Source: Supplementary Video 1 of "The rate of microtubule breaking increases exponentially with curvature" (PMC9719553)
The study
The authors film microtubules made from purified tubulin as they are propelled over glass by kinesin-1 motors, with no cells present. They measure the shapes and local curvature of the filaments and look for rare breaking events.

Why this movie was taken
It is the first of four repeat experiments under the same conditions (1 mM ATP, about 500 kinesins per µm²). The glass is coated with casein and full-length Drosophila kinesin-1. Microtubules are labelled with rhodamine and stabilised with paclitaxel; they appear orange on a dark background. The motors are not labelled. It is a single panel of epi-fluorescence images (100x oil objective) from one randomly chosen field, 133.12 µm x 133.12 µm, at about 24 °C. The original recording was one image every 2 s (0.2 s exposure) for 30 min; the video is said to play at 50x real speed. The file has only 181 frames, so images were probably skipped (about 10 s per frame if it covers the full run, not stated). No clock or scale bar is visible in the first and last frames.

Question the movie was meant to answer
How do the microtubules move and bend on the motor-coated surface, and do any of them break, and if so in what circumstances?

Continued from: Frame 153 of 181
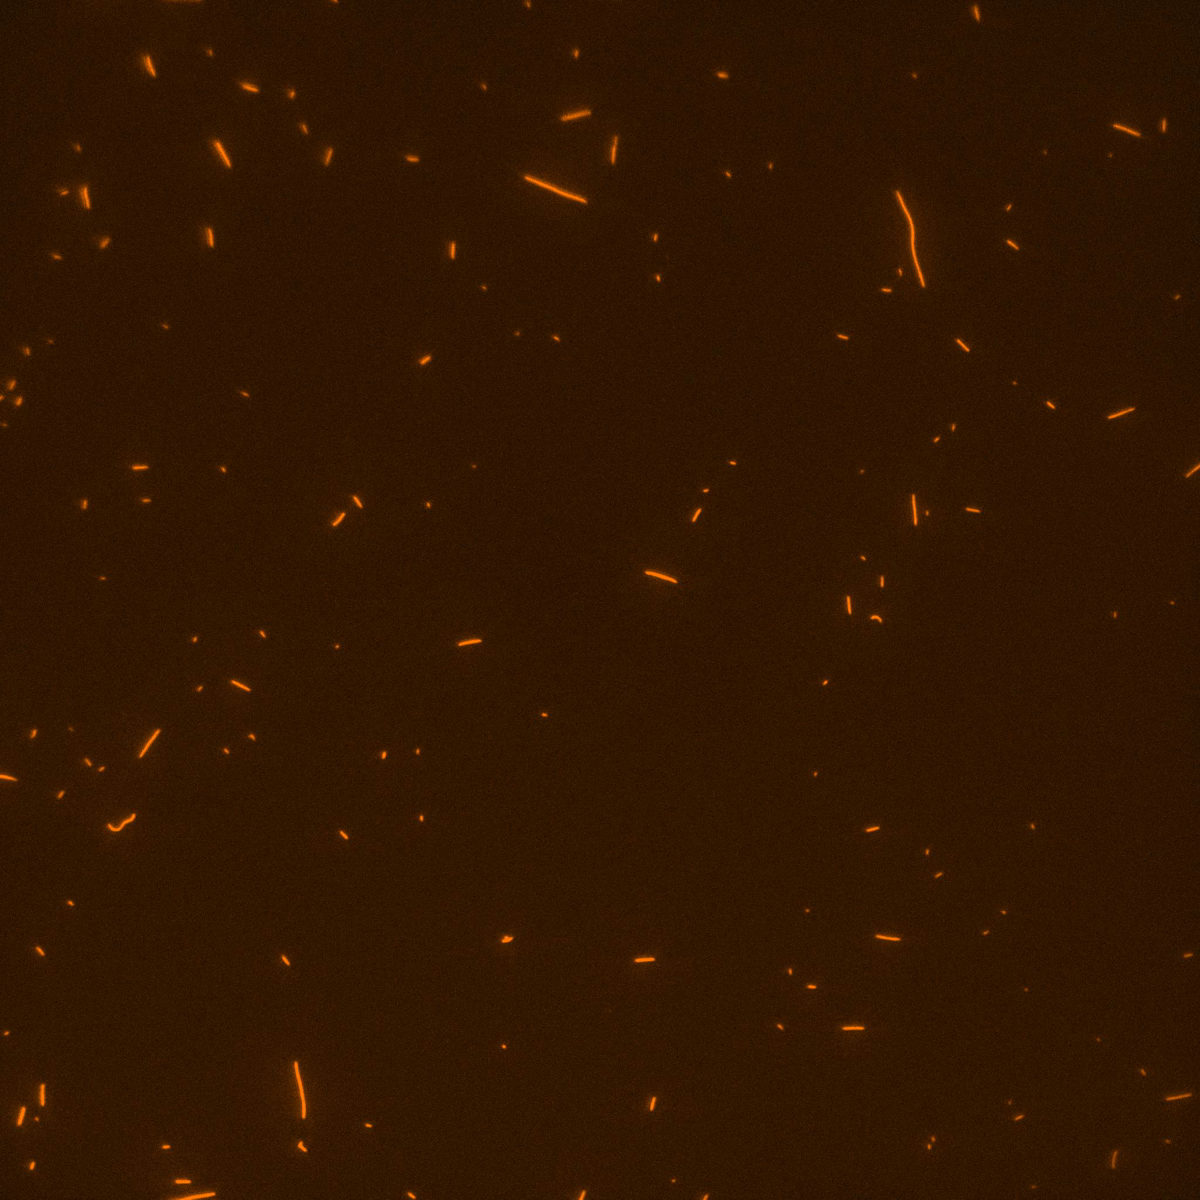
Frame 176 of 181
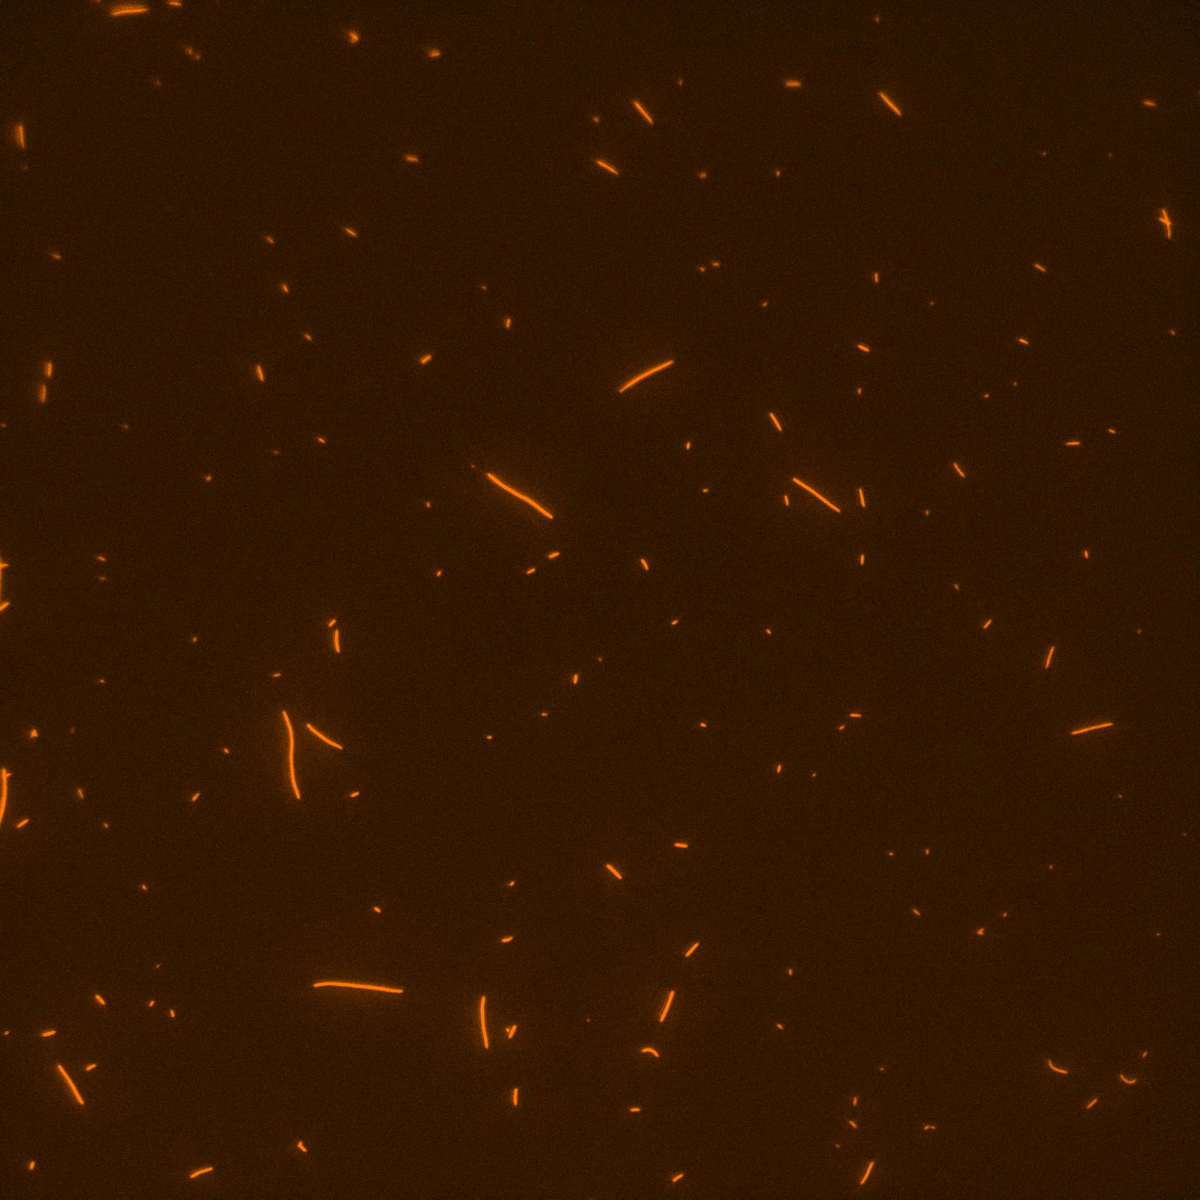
The kinesins carry even the longest microtubules through turns without breaking them, and late in the run pace has not fallen. The 11 µm filament seen high on the right at frame 153 covered about 33–34 µm in each of three four-frame spans, bent near its front, swung onto a new heading and kept its length. Another of about 11 µm held length and speed from frame 161 to 172. One of about 24 µm entered from the right and turned about 45° toward the upper border, still continuous at frame 168.

Filaments of about 10 and 5 µm now nearly meet in a V. A matching 10 µm filament was already approaching at frame 172, and no 15 µm parent was visible, so they are probably passing neighbours.

The 4 µm S-shaped filament was still curled at frame 154, and at frame 155 a straight filament of about 4 µm lay a little less than one frame's travel away, so it probably freed itself whole. Many pinned fragments keep position, and some also orientation, suggesting that more than one attachment stops them swivelling. I add no break.

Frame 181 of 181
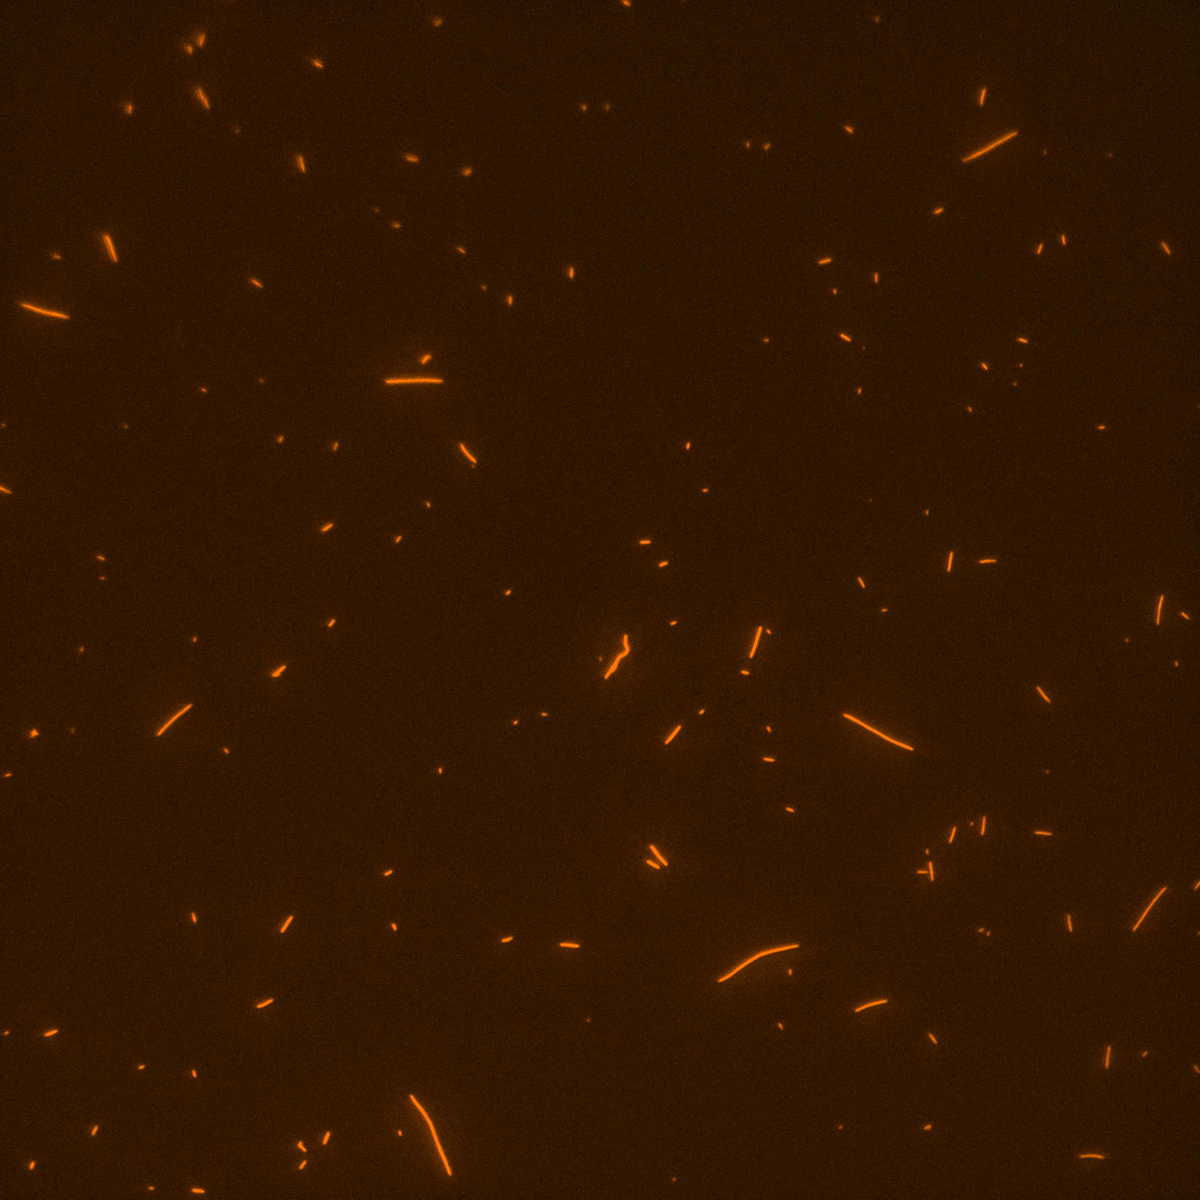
The kinesins finish the run still transporting at about 9 µm per frame, so neither ATP nor motor activity has visibly declined. The V of 10 and 5 µm microtubules came apart at unchanged lengths, one arm gliding downward and the other up and out to the left, confirming that they were passing neighbours. Another 10 µm filament bent gently and kept its length after a short piece crossed its front at frame 179. A 6 µm one likewise shed an apparent hook that was only a passer-by.

A filament of about 5.5 µm was straight one frame ago, but its front is now sharply kinked beside a pinned fragment. Its full length is still there, so the tip has probably caught while motors behind push and buckle the shaft; its fate lies beyond the movie.

I add no break. Across the run the evidence supports three: one at a sharp bend beside another filament, and two in which a front that was probably caught stayed near its site while the rear glided on. Many crossings, U-turns and even rings did no visible harm. Fracture probably needs a tight bend that motors keep loading because the front is hindered, with a weak lattice site perhaps deciding which filaments fail.

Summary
Surface-anchored kinesin-1 uses ATP to propel paclitaxel-stabilised microtubules over glass. Times assume 10 s per frame. Traceable filaments, from about 3 to 48 µm long, glided at about 0.9 µm/s from the first frames to frame 181 (30 min), so neither ATP nor motor activity visibly ran down. The leading tip finds the next motors and sets the path, and the body follows: the 48 µm microtubule (frames 21–34, about 3–6 min) slid through waves that stayed fixed on the glass. When a tip turned sharply or probably caught, motors behind bent the shaft into hooks, hairpins and rings. A 10 µm microtubule broke around frame 32 (5 min), a 7 µm one by frame 36 (6 min), and an 8 µm one probably broke by frame 63 (10 min). Other filaments survived severe bending, including a ring at frame 39 (6 min) and a 16 µm filament's U-turn at frames 77–79 (13 min). Tiny fragments stayed pinned throughout, and the field held more of them late in the run.

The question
The movie answers the question partly. Motion and bending are clear: gliding is steady and tip-led, most filaments are nearly straight, and sharp bends are usually transient (frames 21–29, 39–40, 77–84). Breakage is rare, and every break found followed tight bending. At frames 31–34 a microtubule bent sharply beside an oncoming filament and separated into 7 and 3 µm pieces. At frames 35–36 a filament with a hooked front left about 2 µm of it behind while the other 5 µm glided on, with no partner in contact. At frames 61–64 a caught filament coiled, and about 0.9 µm of its front stayed when the rest left. Many crossings and micrometre-radius bends did no visible harm, so fracture probably needs a tight bend kept under load by a hindered or caught tip, perhaps with a weak lattice site. Skipped images, overlaps and border exchange prevent a reliable breakage rate, and other breaks could be missed.

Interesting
1. Tiny fragments become more numerous between frames 1 and 181: about 8 held position over the first five frames and about 46 over the last five. They could be landing from solution, sticking to inactive motors, or coming from unseen breakage or shedding at ends. The increase is fairly certain, its source is not. Mixing two tubulin labels, tracking landings and washing out free filaments would help separate these.

2. Similar coils had different fates. The frame 39 ring unrolled at its original length, another lasted about a minute (frames 42–48) and probably unwound whole, but the frame 62 coil probably lost its tip. This suggests that holding time, firmness of the catch or lattice quality matters, with moderate confidence. Fast imaging with labelled motors and polarity-marked tips could reveal the catch, and tubulin that repairs lattice gaps could reveal hidden damage.

3. Short microtubules crossed the 48 µm one without obvious slowing (frame 29). Flexible motor tails may let them lift over, which is a guess. Interference microscopy could measure height during crossings, and truncated kinesins or different motor densities would test the role of tail length and motor number.

